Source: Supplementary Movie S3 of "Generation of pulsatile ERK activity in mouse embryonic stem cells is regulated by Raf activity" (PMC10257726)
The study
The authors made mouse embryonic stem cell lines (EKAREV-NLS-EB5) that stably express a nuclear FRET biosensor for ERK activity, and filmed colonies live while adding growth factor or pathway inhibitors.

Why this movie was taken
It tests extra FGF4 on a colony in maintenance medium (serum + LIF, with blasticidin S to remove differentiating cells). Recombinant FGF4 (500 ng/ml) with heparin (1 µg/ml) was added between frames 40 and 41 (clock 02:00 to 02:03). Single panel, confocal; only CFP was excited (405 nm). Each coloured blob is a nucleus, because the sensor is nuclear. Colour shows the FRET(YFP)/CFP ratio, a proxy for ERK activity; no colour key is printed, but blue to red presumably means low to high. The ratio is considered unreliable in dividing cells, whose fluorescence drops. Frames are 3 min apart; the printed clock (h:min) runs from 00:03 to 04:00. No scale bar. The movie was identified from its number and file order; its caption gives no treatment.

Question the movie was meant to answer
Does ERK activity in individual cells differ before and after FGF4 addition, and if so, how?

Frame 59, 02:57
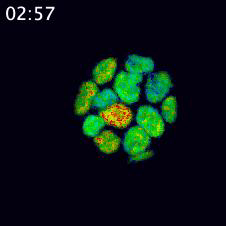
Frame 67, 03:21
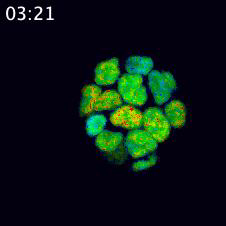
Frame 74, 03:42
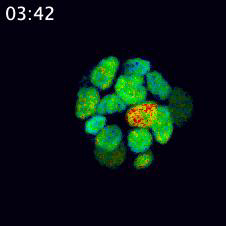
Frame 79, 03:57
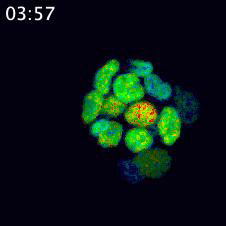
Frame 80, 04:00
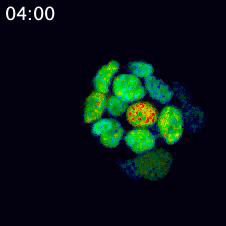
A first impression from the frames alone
The sensor may read CDK1 in mitosis: the ratio rises before nuclear breakdown and drops abruptly at presumed mitotic exit. The right-rim nucleus carries many high-ratio pixels at 03:12-03:24 and the compact lower-rim nucleus does so at 03:39-03:45, each shortly before becoming large and dim. While dim they keep an intermediate ratio. The lower-left cell then drops to a low ratio by 03:51 and the right-rim cell by 03:57, the latter separating into two patches at 04:00. EKAREV-type sensors have been reported to respond to CDK1 as well as ERK (established knowledge). CDK1 activation at mitotic entry and its loss at anaphase would give this order. The notes record the drop but give no mechanism. A two-state drop tied to division would also mean that some late rim 'ERK' rises are cell-cycle signal.

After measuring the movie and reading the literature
ERK sensor lights up during cell division
In these stem cells the ERK sensor's ratio is high just before and during cell division and drops as the cell splits (11 of 11 clearly visible dividing cells high, 10 of 10 followed cells dropping), and in the one cell that divided after ERK's activating kinase was blocked it still happened, so this signal is probably from another kinase, most likely CDK1.

What could not be tested comes first. These data have no CDK1 inhibitor, cyclin or chromatin marker, or separate colour channels, so CDK1 remains an inference. Only one division happened under a MEK inhibitor.

What is seen is firm. When a cell enters mitosis its nuclear sensor spreads out and the cell looks large and dim. In the FGF4 movie three rim cells do this. Compared with pixels of equal brightness all three are high while dim (+0.15 to +0.21), and the two followed to exit drop below their surroundings at frames 75-78 and 78-80 with little change in brightness. The lower-rim nucleus rises clearly before dimming, the right-rim nucleus modestly (3% to 24% high pixels).

The other three movies repeat it. Over all four, 11 of 11 clear dividing cells are high while dim and 10 of 10 followed cells drop; in 8 of 8 measurable cells the rise begins in a compact nucleus. A scan that ignores colour re-finds the main cases, and most other dim bodies sit near or below zero, though a few reach +0.10 to +0.19. Three faint bodies behave similarly but were too noisy to count. One S4 cell stays high for about 48 minutes and falls only when it splits, tying the drop to division.

The key test is in the paper's own control. After PD0325901 in movie S2 the colony falls, but one nucleus keeps climbing, breaks down at frame 46, stays very high (+0.44), and loses the signal over frames 54-58. Early in that fall its brightness is flat. Against this, it was a single cell, slightly high before the drug, and only about 15 minutes into inhibition when it broke down. In uninhibited cells the early rise could equally be an ERK pulse.

The best reading is a mitotic signal that does not need MEK, most likely CDK1 acting on the sensor. Another mitotic kinase or reduced phosphatase activity would look the same.

The paper excludes dividing cells for their fluorescence drop, does not discuss a mitotic ratio change in the text read, and does not plot this cell in Fig 1G; Figs 1-4 were viewed. Its conclusions about brief pulses probably survive, since pulses vanish with the drug. The caution is for nuclei about to divide.

The effect is known in kind: a zebrafish study saw M-phase signal persist under MEK inhibition (PMC6337290), and newer sensors were built to remove CDK1 sensitivity (PMC12616953). New here is the mouse stem cell case and its time course through exit.

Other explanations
1. Dimness, background or display artefact. For: hue is biased at low signal; low values in the last frames are dim. Against: the bias is to blue while 11 of 11 dim mitotic cells are on the high side; in the hue-blind scan most other dim bodies stay near or below zero, with a few positive exceptions (S3 f9-46 up to +0.10, S2 f22-27 up to +0.16, S4 f54-61 up to +0.19); the drop occurs at flat V in S2. About 3% as main cause.
2. True ERK activity in G2/M. For: only one cell was tested under inhibitor; ERK pulses are common and as bright. Against: that cell rises after 1 µM PD0325901 as the colony falls. About 7% as main cause; it may add to uninhibited cells.
3. Another mitotic proline-directed kinase, or lowered phosphatase activity. Not separable here. About 10%.
4. Dispersal of the sensor into cytoplasm altering the ratio. Against: the rise starts in compact nuclei in 8 of 8 measurable cells, and in S2 the fall (f54-57) comes while the sensor is still dispersed. About 3%.
5. Response to added FGF4. Against: 8 of 8 in movies without it. Under 1%.

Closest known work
Nearest: PMC6337290 (passages opened), zebrafish with an ERK FRET biosensor (NES form): signal rises at M-phase entry, patches remain under a MEK inhibitor, and the authors suggest cyclin B/CDK1. Same: rise, MEK-inhibitor result, suggested kinase. Left as new here: mouse ESCs and nuclear EKAREV, the single-cell course through the plateau and drop in 10 divisions, and one cell under PD0325901 in the authors' own control movie.
PMC12616953 (opened): says EKAREN4/5 were made because earlier EKARs are phosphorylated by CDK1, giving non-ERK signal in G2/M. The original EKAREN paper did not appear in my searches.
PMC7615346 (opened): ERK-KTR also responds to Cdk1; different sensor.
PMC8918804 (opened): ERK-KTR pulses in mouse ESCs from birth to division; no mention of CDK found.
PMC4337632 (opened): mouse skin ERK FRET and G2/M progression; no Cdk1 control in passages read.

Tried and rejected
Mean hue was replaced by brightness-matched residuals because dim pixels lean blue. A small central ROI understated the right-rim rise (whole nucleus). A hue-blind scan for dim bodies was added to avoid picking cells by colour; it re-found the main cases and led me to measure S4 f31-42. An ROI for the compact phase of S4_up missed the nucleus, so its early rise is not counted though it looks orange by eye. Three faint bodies were measured and left out as too noisy. A second division under MEK inhibitor was sought in S2 f78-101; none was clear. The tall early post-drug peak in Fig 4A might be premitotic, but has no movie and is not claimed.

